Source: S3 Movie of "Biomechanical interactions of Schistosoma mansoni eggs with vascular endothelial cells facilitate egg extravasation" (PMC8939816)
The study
S. mansoni eggs are laid in the host's blood vessels and cannot move by themselves. The authors place eggs isolated from infected hamster livers on confluent human umbilical vascular endothelial cells and use microscopy to study how the cells and egg interact mechanically, comparing live mature, live immature and dead eggs.

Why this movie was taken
It is the time course for one live mature egg. The cells grow on a soft, elastic, fibronectin-coated polyacrylamide gel (about 8 kPa, 40 µm thick) carrying 0.2 µm red fluorescent beads near its surface; the beads serve as position markers for the gel. Left: bright field, showing the large oval egg and the cells. Right, labelled "Substrate deformation": bead fluorescence, shown in grey. Bead z-stacks were taken on a spinning disc confocal (40 planes, 0.4 µm apart). Whether the right panel is a single plane is not stated. The methods give 1 h intervals for the time-lapse stacks, but no clock is printed and the timing of these 9 frames is uncertain. No scale bar is visible.

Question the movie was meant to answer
Does the bead-marked gel change while the egg and cells are together, and if so, where and when, and what do the egg and cells do meanwhile?

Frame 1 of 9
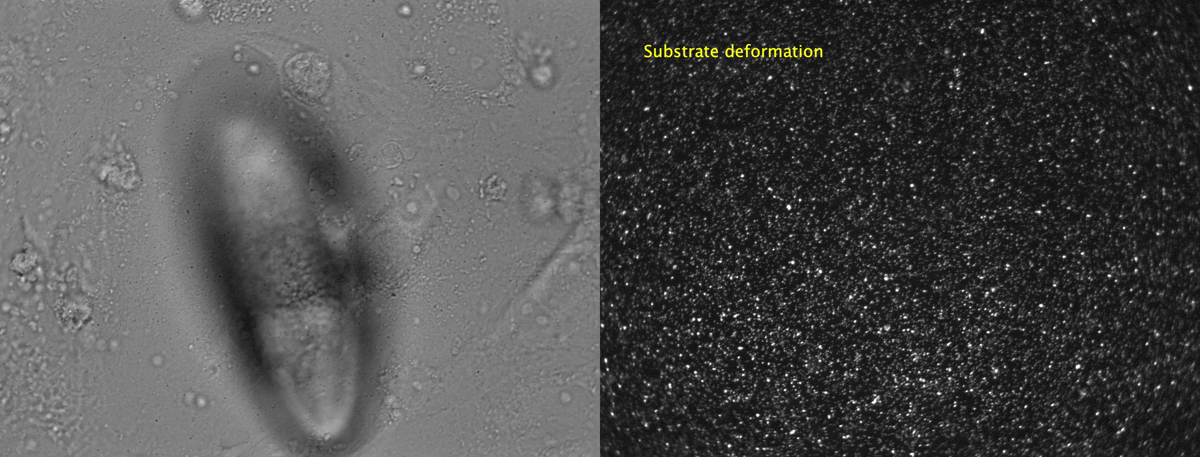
A live mature *Schistosoma mansoni* egg, a rigid, cross-linked protein shell enclosing a developed miracidium, lies on a sheet of human umbilical vein endothelial cells. The larva cannot propel the egg, yet in the host eggs must leave the vessel and reach the gut lumen. Endothelial cells can supply force: actomyosin pulls through integrin adhesions on fibronectin, and in other work these cells crawl over eggs and cover them. The soft gel below yields elastically to such loads, so its beads should shift sideways under traction, or move down out of focus where something pushes into it. The experiment asks whether the egg and cells together load the gel this way.

At this point the egg is already in close contact with the layer. Thin, spread cells surround it, with some rounded, granular cells or remnants among them. A granular band crosses the egg's middle and continues onto the neighbouring layer on one side, probably endothelial cytoplasm lying against the shell, although one focal plane cannot say whether it is above or below. The blurred shell hides the larva's anatomy and any movement.

The beads form a nearly continuous carpet, with no egg-shaped gap. They are sharper and denser toward the egg's narrower, bright end, which could reflect gel tilt or focus. Without an unloaded reference, existing strain cannot be excluded; this is the baseline.

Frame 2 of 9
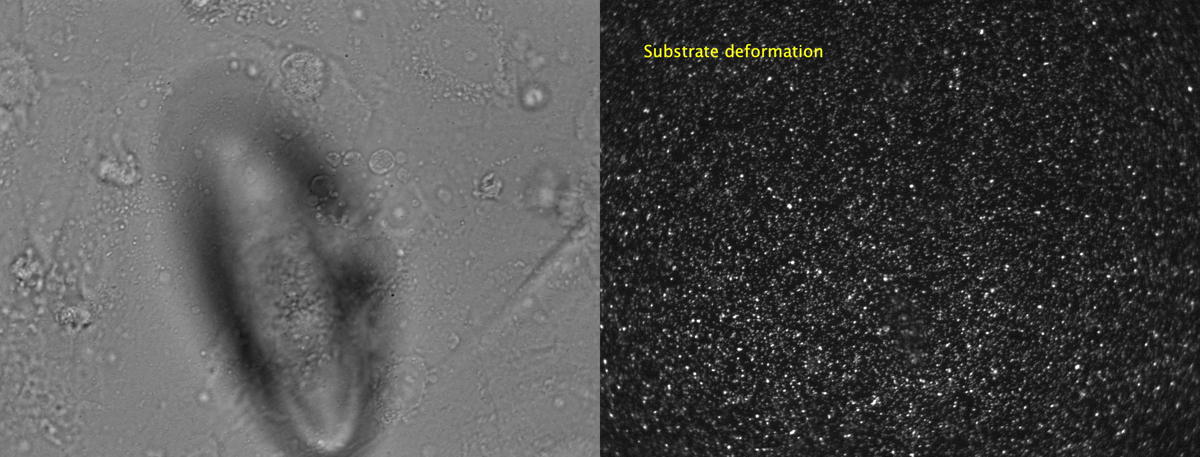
The gel has begun to yield beneath the egg, and the endothelial cells are probably rearranging against an almost stationary shell. In a small elongated patch under the narrower half, bead contrast has fallen to about half its starting value, more than anywhere else in the field, and the beads there look swollen and blurred rather than missing. That is how beads leaving the focal plane should look, so this is probably the first local indentation.

Most bright beads otherwise keep their relative positions. Only beneath the blunt half's flank, opposite the vesicles, have beads shifted together, by under 1% of the egg's width, inward under the egg and toward its blunt end. That is barely above the scatter, but would fit a weak inward pull by cells there.

The granular cytoplasm that crossed the shell as a band now forms a broader patch, still joined to the textured material on the flank. A cell spreading along the shell by actin-driven protrusion would do this; miracidial tissue inside is an alternative, since its depth is unresolved. The largest clear vesicle beside the egg now lies closer to the shell, so the material along that flank is moving, although sharper focus prevents me from calling new blebs.

The shell's flanks stay in place. Its narrower end shows its bright rim slightly farther out, which may be slight tilting or the focus shift.

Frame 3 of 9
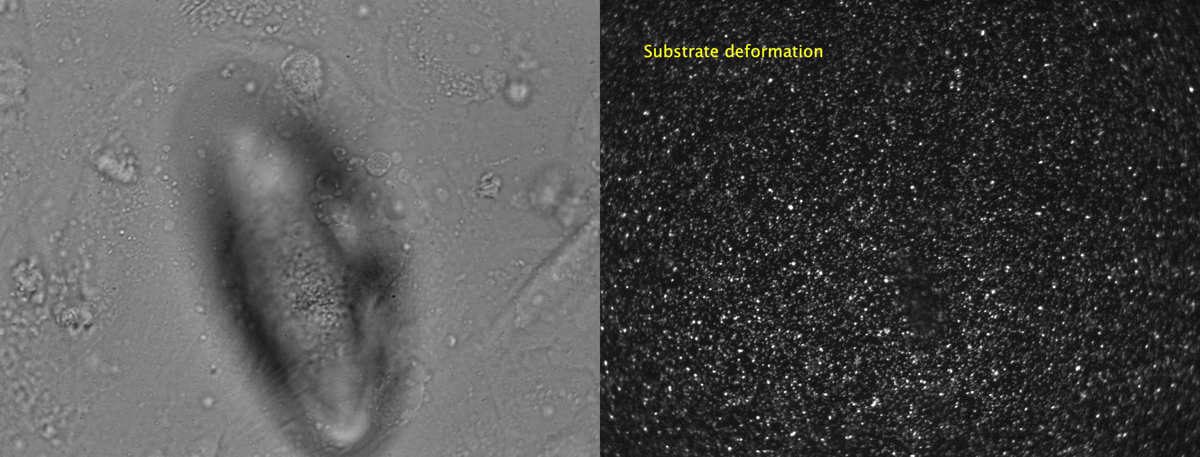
The egg and the cells around it now clearly load the gel at one small spot. The blurred patch has become a distinct dark gap in the bead carpet, about a fifth of the egg's length and directly in line with the granular area. Its centre lies nearer the blunt end than the first patch did, by somewhat under a tenth of the egg's length, so the contact has moved as well as deepened. The gel has probably yielded vertically there, carrying beads out of focus. Simple shading by the egg should give a larger, egg-shaped shadow. Downward indentation is likeliest, though one view cannot exclude upward pulling.

The egg is no longer stationary: it has shifted sideways by a little under a tenth of its width, toward its vesicle-lined flank, while rounded cells and vesicles beside it barely moved. The surrounding beads did not follow it; only the slight inward shift under the opposite flank of the blunt half persists, so the shell has probably slid, rolled or tilted over the gel. The granular patch is sharper and may be cell material pressed under the shell at the contact point, or larval tissue within. Endothelial cells adhering to the shell could pull and tilt it by actomyosin contraction; larval movement shifting the egg's balance remains possible.

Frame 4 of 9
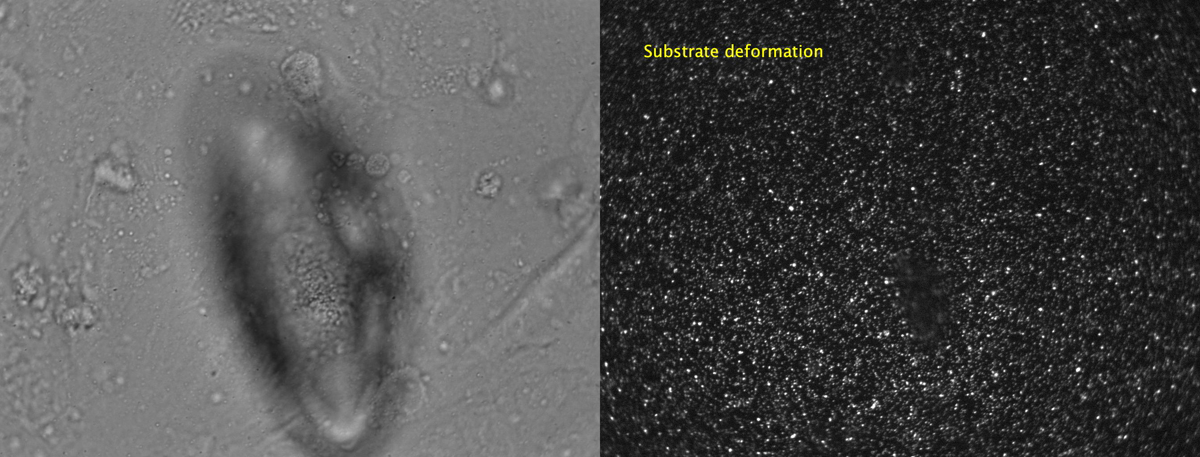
The egg and cells are pressing deeper into the gel and over a wider footprint. The dark gap in the bead carpet has roughly doubled in area, broadening more than it lengthened, with its long axis close to the egg's own. Beads around it still show no lateral displacement of their own, and the slight inward shift under the blunt half's opposite flank has hardly grown. The change since the last view is therefore local and mostly vertical.

The granular patch overlying the gap has also broadened toward the blunt end and gained a clearer rim, although its central granules keep their arrangement. That favours endothelial material flattened beneath the shell over a moving larva.

The egg's sideways shift is turning into a swivel: its blunt half has gone on moving toward the vesicle-lined flank by a few percent of the egg's width, while its narrow tip has stopped. Cells adhering higher on the shell might draw that half across and down.

Beside the narrower end a rounded lobe has sharpened, probably a cell bulging or spreading against the shell. A thin cell edge or process also now reaches closer to the egg from the neighbouring layer.

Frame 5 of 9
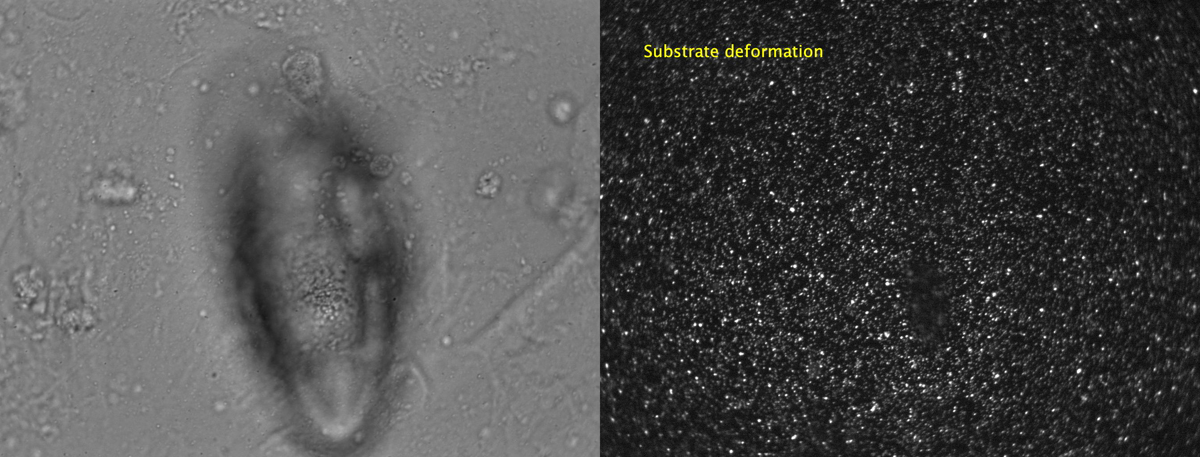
The egg is swivelling about its loaded contact, and the gel beneath it has partly recovered while starting to shear around it. Its blunt half has swung toward the vesicle-lined flank and its narrower tip slightly the other way, yet the granular patch between them has barely moved. Adhesion or friction at that spot probably makes it the pivot. Unequal pulling by endothelial cells along the shell could supply the torque; larval movement remains possible, since neither forces nor larval anatomy can be seen.

The bead gap has narrowed and lost about a quarter of its area, and it sits a little closer to the vesicle-lined flank. The downward load has probably eased or been redistributed, although a slightly deeper imaging plane would also shrink the gap. At the same time beads beneath the narrower end have moved sideways together by almost 1% of the egg's width, away from the vesicle-lined flank, the same way as the tip. The egg, or cell material gripping it, is probably beginning to drag the gel surface along.

The larger vesicles stay nearly fixed as the shell turns, so they probably belong to cells on the layer rather than to the egg. The granular patch likewise does not follow the shell's swing, favouring endothelial material at the contact, although its edges have softened.

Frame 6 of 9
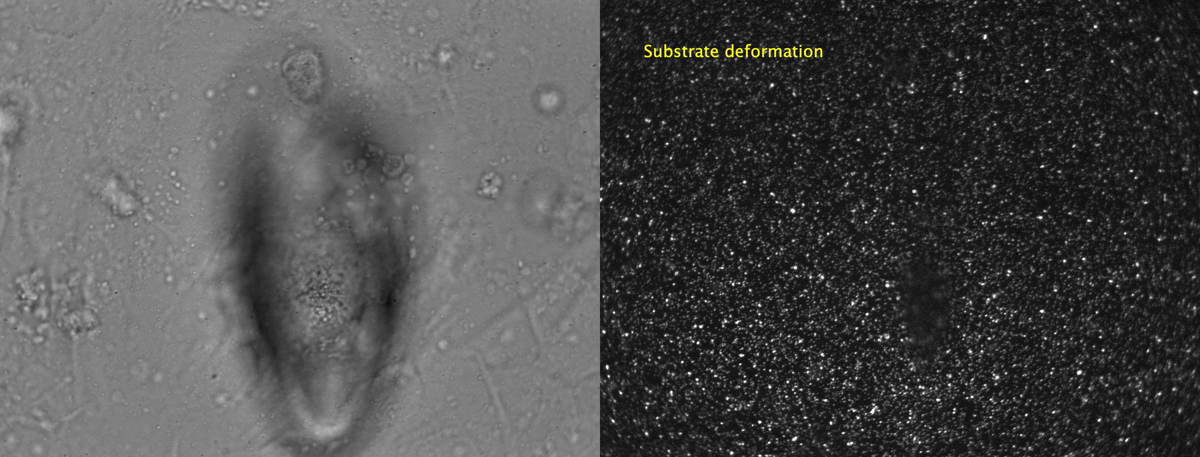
The egg and cells are loading the gel more strongly again after the partial easing. The bead gap is darker, nearly twice as large and longer at both ends, more so toward the egg's narrower end. This fits deeper local indentation; the bead field also dims broadly toward the blunt end, but that is probably focus or tilt.

The gel is also being sheared more. Beads beneath the narrower end have moved farther away from the vesicle-lined flank, now by a little over 1% of the egg's width from where they began, while beads far from the egg keep their relative positions. The egg's narrow tip swings the same way and its blunt half edges toward the vesicles. Gel moving with the shell suggests that the turning egg, or cells clamped between egg and gel, drags the surface through a gripped contact. The granular patch above the gap stays nearly put, which supports a pivot there.

The sharp ridge and bright pocket along the vesicle-lined flank have faded, perhaps because the shell rolled or tilted too. Vesicles there moved slightly outward, so they are not as fixed as I said, perhaps pushed aside by the shell or carried by moving cells.

Cell edges in the neighbouring layer have rearranged, so the endothelium remains active and could supply the pull, although its forces are not measured here.

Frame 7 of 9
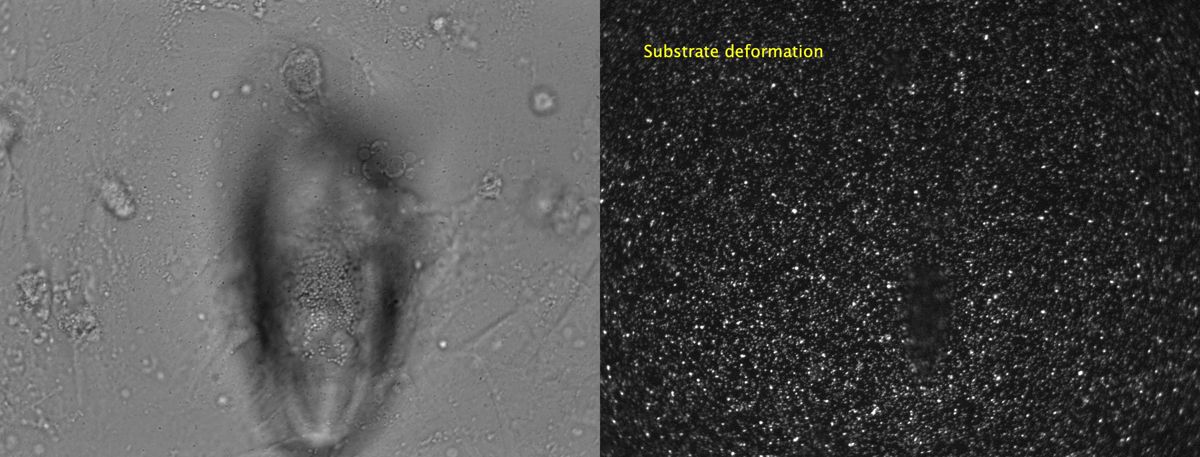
The egg and cells keep the gel indented, with the loaded spot creeping toward the egg's narrower end. The bead gap is about as dark and only slightly smaller, but both its ends lie farther that way. The sideways displacement of beads beneath the narrower end is held at its earlier level, so load is being redistributed rather than increased, and the gel has not sprung back.

The granular patch now resolves into a wider field of distinct granules, with a smooth rounded area, possibly a nucleus or vacuole, toward the narrower end. Focus has shifted, so this need not be growth. Fine specks sharp in the same view match the positions of the gel's fluorescent beads, so the view is focused near the gel surface and the granules lie close to that level. With the beads missing there, it looks as though granular material occupies the space from which the gel has been pushed down. This could be endothelial cytoplasm under the shell; the underside of the egg is harder to exclude.

Thin cell edges and fibre-like processes converge more clearly on the vesicle-lined flank, giving plausible anchors for pulling the egg down. Larger, thin-walled vesicles there look like blebs, probably from stressed cells, though focus also sharpens them. The shell's swivel has slowed, with its narrow tip moving only slightly farther from that flank.

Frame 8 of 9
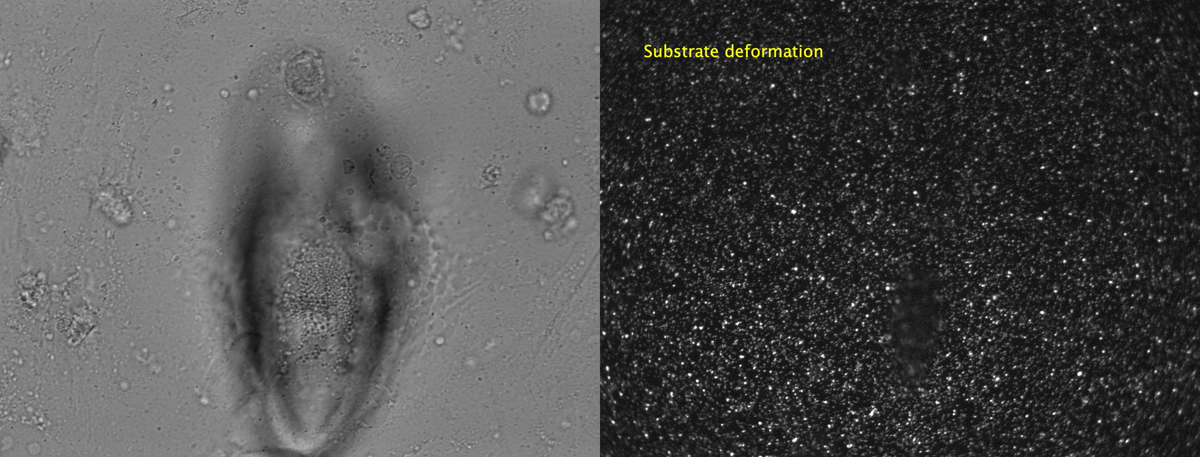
The egg and cells are indenting the gel over a larger patch, with the load shifting toward the egg's narrower end and across its axis. The bead gap has grown by about a quarter, mostly by lengthening toward the narrower end, and has moved away from the vesicle-lined flank. The shell's lower half moved the same way, its narrow tip by nearly a tenth of the egg's width, so the swivel has resumed. Beads beneath that end have been carried farther in the same direction, to about 2% of the egg's width from where they began, while beads beneath the blunt half lean the opposite way. The gel surface is thus being twisted weakly around the contact in the egg's own sense of rotation, as drag through a gripped contact would do.

The granular patch has become a broad oval, aligned with the shell and overlapping most of the gap. The gel's beads are sharply in focus in this view, so the granules lie near the gel surface and part of the apparent expansion is focus. They could be compressed endothelial cytoplasm or the egg's own underside or contents pressed to that level.

Along the vesicle-lined flank, a scalloped, lobed border now abuts the shell, probably endothelial cells spreading or ruffling against it and a plausible source of pull. The bleb-like vesicles there look dark and grainy, but they are the same cluster with contrast changed by focus, so there is no evidence that they are breaking up. Larval movement still cannot be excluded.

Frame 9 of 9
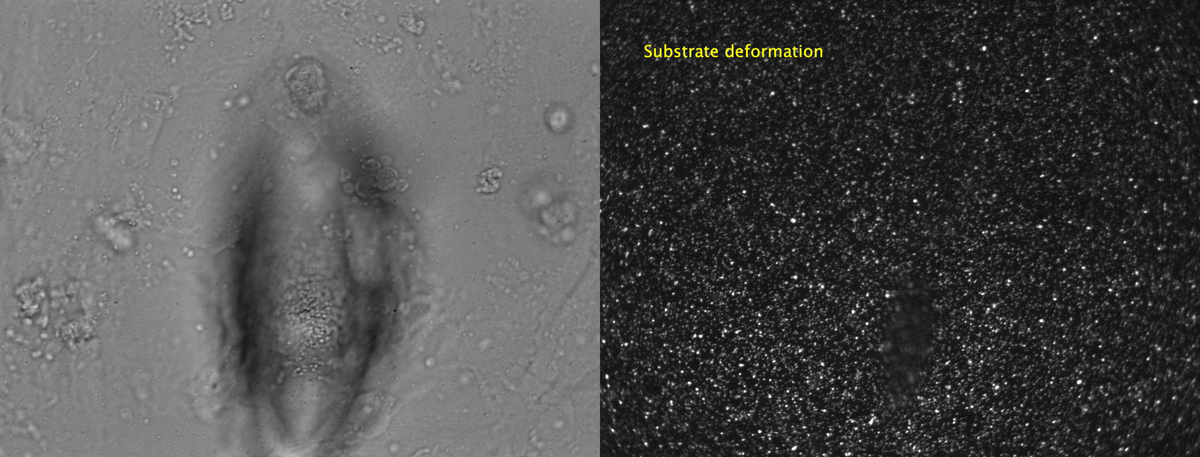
The egg and cells keep the gel indented and twisted to the end. The whole view has drifted along the egg's axis since the last frame, and this accounts for about half of the gap's apparent jump. Relative to the surrounding beads, the loaded spot still moved slightly toward the narrower end and farther from the vesicle-lined flank, at nearly the same size, so the contact is probably rolling or sliding rather than simply sinking deeper. The narrow tip swung a little farther away from that flank; the drift leaves no clear advance along the axis.

Beads beneath the narrower end stay displaced in the direction the tip has turned, and beads beneath the blunt half lean slightly more the other way. The gel therefore stores a weak twist as well as a dent, and neither has relaxed.

The granular field looks smaller, toward the narrower end, but the focus has left the bead plane, so no real contraction can be claimed. Its origin remains unresolved. A smooth, sharply bounded pocket has reappeared on the vesicle-lined flank, perhaps a cell lobe against the shell, and the vesicles there still form a rounded, thin-walled cluster.

Overall, the gel yields locally and persistently beneath a shifting egg and is dragged sideways as the egg turns. Endothelial pulling remains plausible, but egg weight and larval movement are not excluded.

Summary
Endothelial cells grip fibronectin through integrins and can pull with actomyosin. A rigid egg held against them can pass that load into the soft gel. In frame 1 the live egg lies among spread cells and the bead carpet has no gap. In frame 2 bead contrast halves in one small patch beneath the egg's narrower half. By frame 3 this is a distinct gap, nearer the blunt end and under the granular area, probably because the gel is pushed down there. The footprint enlarges in frame 4, shrinks by about a quarter in frame 5, nearly doubles in frame 6, then lengthens and shifts toward the narrower end through frame 9, when it is about a third of the egg's length. Meanwhile the egg moves sideways (frame 3), and from frame 4 its long axis swings, by roughly 15–20° by the end. From frame 5 the gel is also dragged sideways with the turning egg. Neighbouring cells rearrange edges and vesicles beside the shell. If frames are hourly, which is uncertain, the first change appears within about one hour and a clear dent within two, lasting at least six more. The source of force is not visible; endothelial pulling, larval movement and egg weight all remain possible.

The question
Partly answered. The gel does change, locally beneath the egg, from frame 2 onward, with partial recovery in frame 5 and the largest footprint in frames 8 and 9. Two components are visible once the steady drift of the whole view is set aside. One is loss of focused beads in the gap, probably vertical indentation: in frames 7 and 8 granular material is sharp at about the bead level where beads are missing, which favours gel pushed down over gel pulled up. The other is a weak lateral twist: beads beneath the narrower end end up displaced by about 2% of the egg's width, away from the vesicle-lined flank, and those beneath the blunt half by less, in the opposite direction. Beads far away keep their relative positions. During this, the egg shifts and swivels while the cells remain active around it. The movie does not show depth, and local optical blocking is not fully excluded. One live egg, without a no-cell or dead-egg comparison here, cannot show who generates the force.

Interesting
1. The egg swivels about the region above the gap, and the gel under it twists in the same sense. Gel moving with the egg suggests drag through a gripped contact. Unequal pulling by cells along the two flanks could supply the torque. The rotation and twist are clear; the cause is a guess. Test with blebbistatin, dead eggs and eggs on cell-free gel, tracking shell angle and bead displacement together.

2. The loaded footprint is much smaller than the egg, about a tenth of its outline at most, and it moves: toward the blunt end between frames 2 and 3, then toward the narrower end from frame 7. The egg may be rocking or rolling its contact along the shell as cells draw it down. I am fairly sure of the footprint's movement, unsure of rolling. Test by reconstructing bead depth and labelled shell in three dimensions.

3. Granular material overlies the gap near the gel's level, and bleb-like vesicles persist beside one flank. The first could be compressed endothelial cytoplasm or egg contents; the second, stressed cells responding to load or egg secretions. Both identities are uncertain. A larva can be seen moving inside another egg of this study, filmed separately after 24 h, but the sparse frames here cannot reveal such motion. Test with membrane, actin and nuclear labels plus a death dye and fast imaging, comparing live eggs, dead eggs and egg-sized beads.

